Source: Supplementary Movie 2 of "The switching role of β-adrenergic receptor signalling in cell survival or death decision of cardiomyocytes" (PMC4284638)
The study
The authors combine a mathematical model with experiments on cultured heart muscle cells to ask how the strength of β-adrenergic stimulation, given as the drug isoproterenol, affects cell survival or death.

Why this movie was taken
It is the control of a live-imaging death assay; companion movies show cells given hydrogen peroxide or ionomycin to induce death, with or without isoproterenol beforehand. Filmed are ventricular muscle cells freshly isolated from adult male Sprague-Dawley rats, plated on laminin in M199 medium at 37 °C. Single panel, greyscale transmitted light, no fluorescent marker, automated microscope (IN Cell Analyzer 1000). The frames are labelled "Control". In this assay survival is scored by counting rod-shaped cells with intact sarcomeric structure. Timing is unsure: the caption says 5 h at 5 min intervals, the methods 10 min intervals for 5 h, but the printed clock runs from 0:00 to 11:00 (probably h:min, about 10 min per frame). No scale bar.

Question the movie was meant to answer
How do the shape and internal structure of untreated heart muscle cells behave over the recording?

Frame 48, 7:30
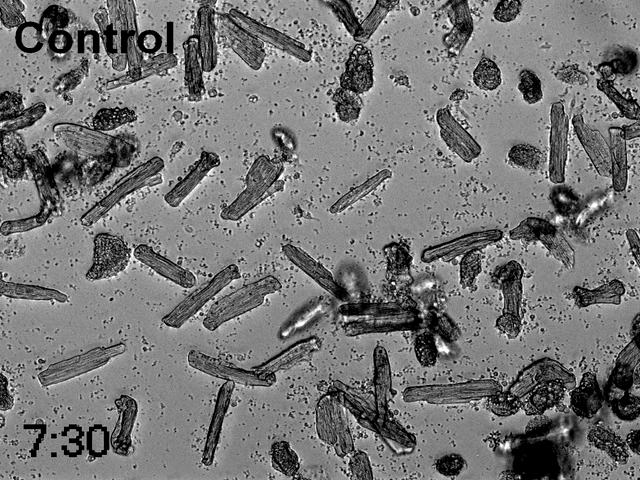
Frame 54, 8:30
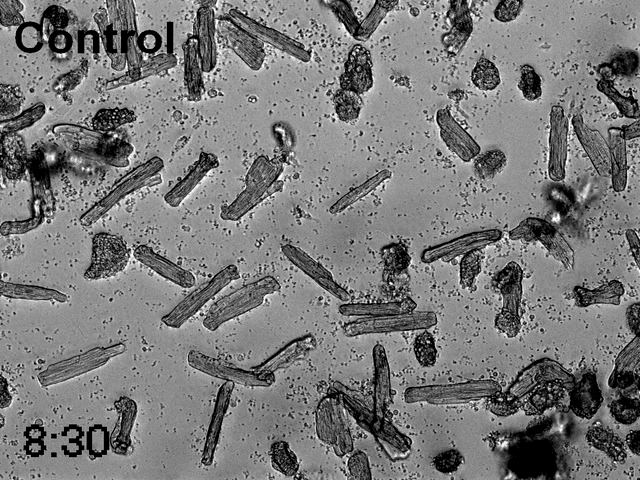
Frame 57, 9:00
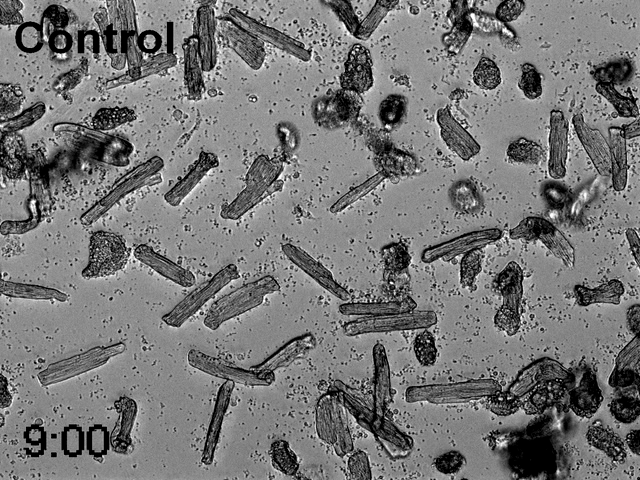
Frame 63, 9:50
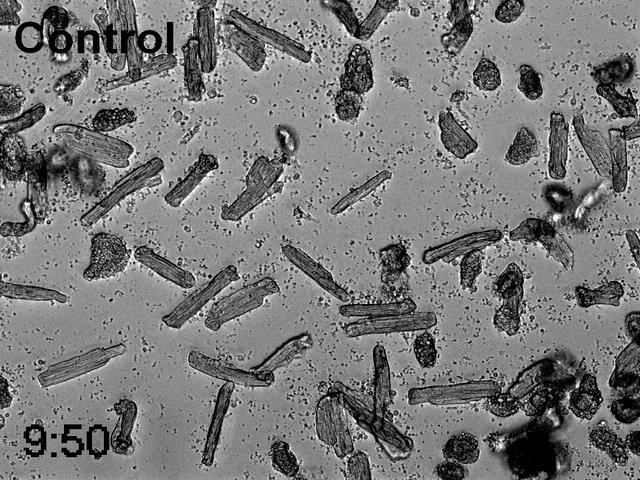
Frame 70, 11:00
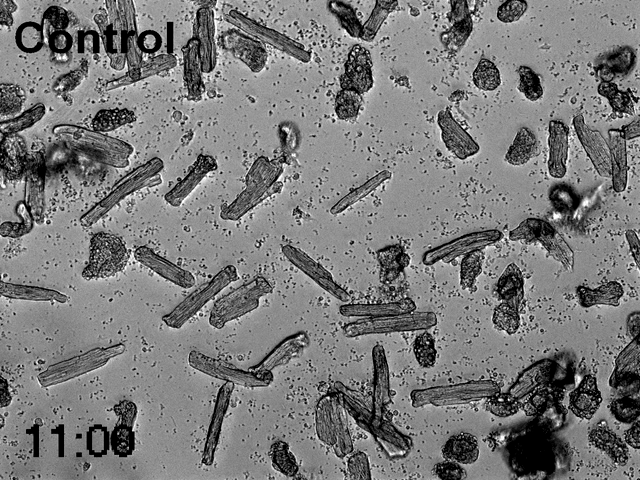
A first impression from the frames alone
A myocyte already about 15 percent short contracts further and relaxes back to its shortened length, not its original one. Over the recording this cell slowly lost roughly 15 percent of its length. At 9:50 it was briefly shorter with an indented flank, and by 10:10 it had returned to about its length before the dip. A cell locked in rigor cannot relengthen, so its myosin could probably still release actin. That argues against ATP exhaustion as the cause of its slow shortening. Raised resting calcium, or remodelling of the cell ends in culture, fits better. The notes leave rigor and calcium equally likely, and this cell may separate them. The relengthening is seen; the mechanism is inference.

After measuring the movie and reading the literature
A shortening heart cell can still relax
One untreated rat heart muscle cell that had slowly lost about a sixth of its length was caught a further 13 percent shorter and was back on its slow trend two frames later, so it was probably not locked stiff; 3 of 17 other rods in the same movie were also caught in deep short-lived shortenings.

What could not be tested comes first. The claim that this cell twitched needs fast imaging; the cause of its slow shortening needs a calcium dye, an ATP sensor and a myosin inhibitor. None exists here, so only shape is seen.

What is seen is firm for one cell. A broad rod in the untreated control slowly loses length, from 68 px to 56.5 px by frame 62. At frame 63 it is 49 px, at frame 64 it is 52 px, and at frame 65 it is 56 px, where the slow trend would have put it. Both ends and the inside move, focus is normal and stage jitter was removed. It then shortens faster, to 53.5 px at frame 70.

The event is not unique. The same cell is short by 2.5% or more at frames 9, 17 and 61 too. Of 18 rods measured in this movie, 4 show deep dips, with recovery seen in 3; in the fourth the movie ends on the dip. The plain reading is that some living cells contract now and then and a snapshot sometimes catches one. Such contractions, as distinct from contracture that does not reverse, are described in cultured adult mouse myocytes (PMC4760411). What remains new is a single cell's length history in rat: relaxation returns to a shrinking baseline.

A cell in rigor cannot shorten and let go, so rigor is unlikely for this one cell up to frame 65 (inference). A partial or later fall in ATP remains possible. Between raised resting calcium and remodelling of the cell ends the evidence is balanced. For the ends: this cell's slow loss includes its end segments while the deep dip spares them. Against: its small dips at frames 9 and 17, and a dip in another rod, do involve the ends, and the slow tracking failed in two rods. For calcium: all four rods with deep dips also shorten slowly. Against: several others shorten without a clear reversible dip.

Companion movies do not settle whether it repeats. Of 49 rods, 14 were flagged and only 2 checked by eye; neither was a reversible dip.

A hint that two distant cells dip in the same frames does not survive a strict threshold (2 of 3 dips match), and the second cell is still at the first one's deepest dip.

The source paper's Figure 4, text and supplement, the last two by keyword, report no twitching or length. Overall: real, ordinary in kind, and modest evidence against rigor in one cell.

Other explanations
1. Tilt, focus, jitter or repeated frame: about 0.03. For: 1-2 px jitter. Against: both ends and interior converge after registration; focus normal; most rods show no change at frame 63.
2. End curling out of plane and back: about 0.07. For: rounded ends; small early dips sit at the ends. Against: the deep dip lies in the middle segments.
3. One contracture of 10 min or more that relaxes, frames 63-64: about 0.2. For: two consecutive short frames. Against: earlier dips last one frame.
4. ATP exhaustion and rigor as cause of the slow part: about 0.08. For: one-way loss, quickening after frame 65. Against: full return to trend from -13%. Partial or later ATP fall not excluded, and ATP was not measured.
5. Raised resting calcium as cause of the slow part: about 0.4. For: by eye in the kymographs all 4 rods with deep dips also shorten slowly, and this cell's deepest dip is late. Against: C1, H, BR and UR shorten slowly without a clear reversible dip; no calcium signal exists.

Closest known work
Nearest, opened in passages: PMC4760411. Adult mouse ventricular myocytes in M199; spontaneous contractions, defined as cells returning at once to their original length, were counted over 1 min and separated from hypercontracture, which does not return; blebbistatin and BDM reduced them. Same: unpaced cultured adult myocytes contract and relax, and lasting shape loss is separate. Left as new: only a single-cell length history in rat, where the relaxation returns to a slowly shrinking baseline.
PMC12872633 (opened in passages): adult rat myocytes in M199; myosin inhibitors reduce hypercontracture after ATP depletion. Different: imposed depletion, no spontaneous relaxation.
Not opened, openings only: PMC4522161 (rat myocytes lose rod shape in culture), PMC5852542 (calcium waves in rat myocytes), PMC7353499 (remodelling of adult rat myocytes in culture).

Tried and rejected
Focus, drift and repeated-frame artefacts. Link between dips and vertical stage offset: no consistent sign by eye. Edge-fit band A rejected because it jumps between two edges. Loose granular cell gran2 rejected as a still control: it gives -8 to +5%; debris patch 1 gives one -10% flag at frame 6, not inspected. A check used a wrong crop. ISO+ionomycin rod f56 is a lasting step. My earlier statement that twitching is unrelated to slow shortening is withdrawn: all 4 rods with deep dips also shorten slowly.

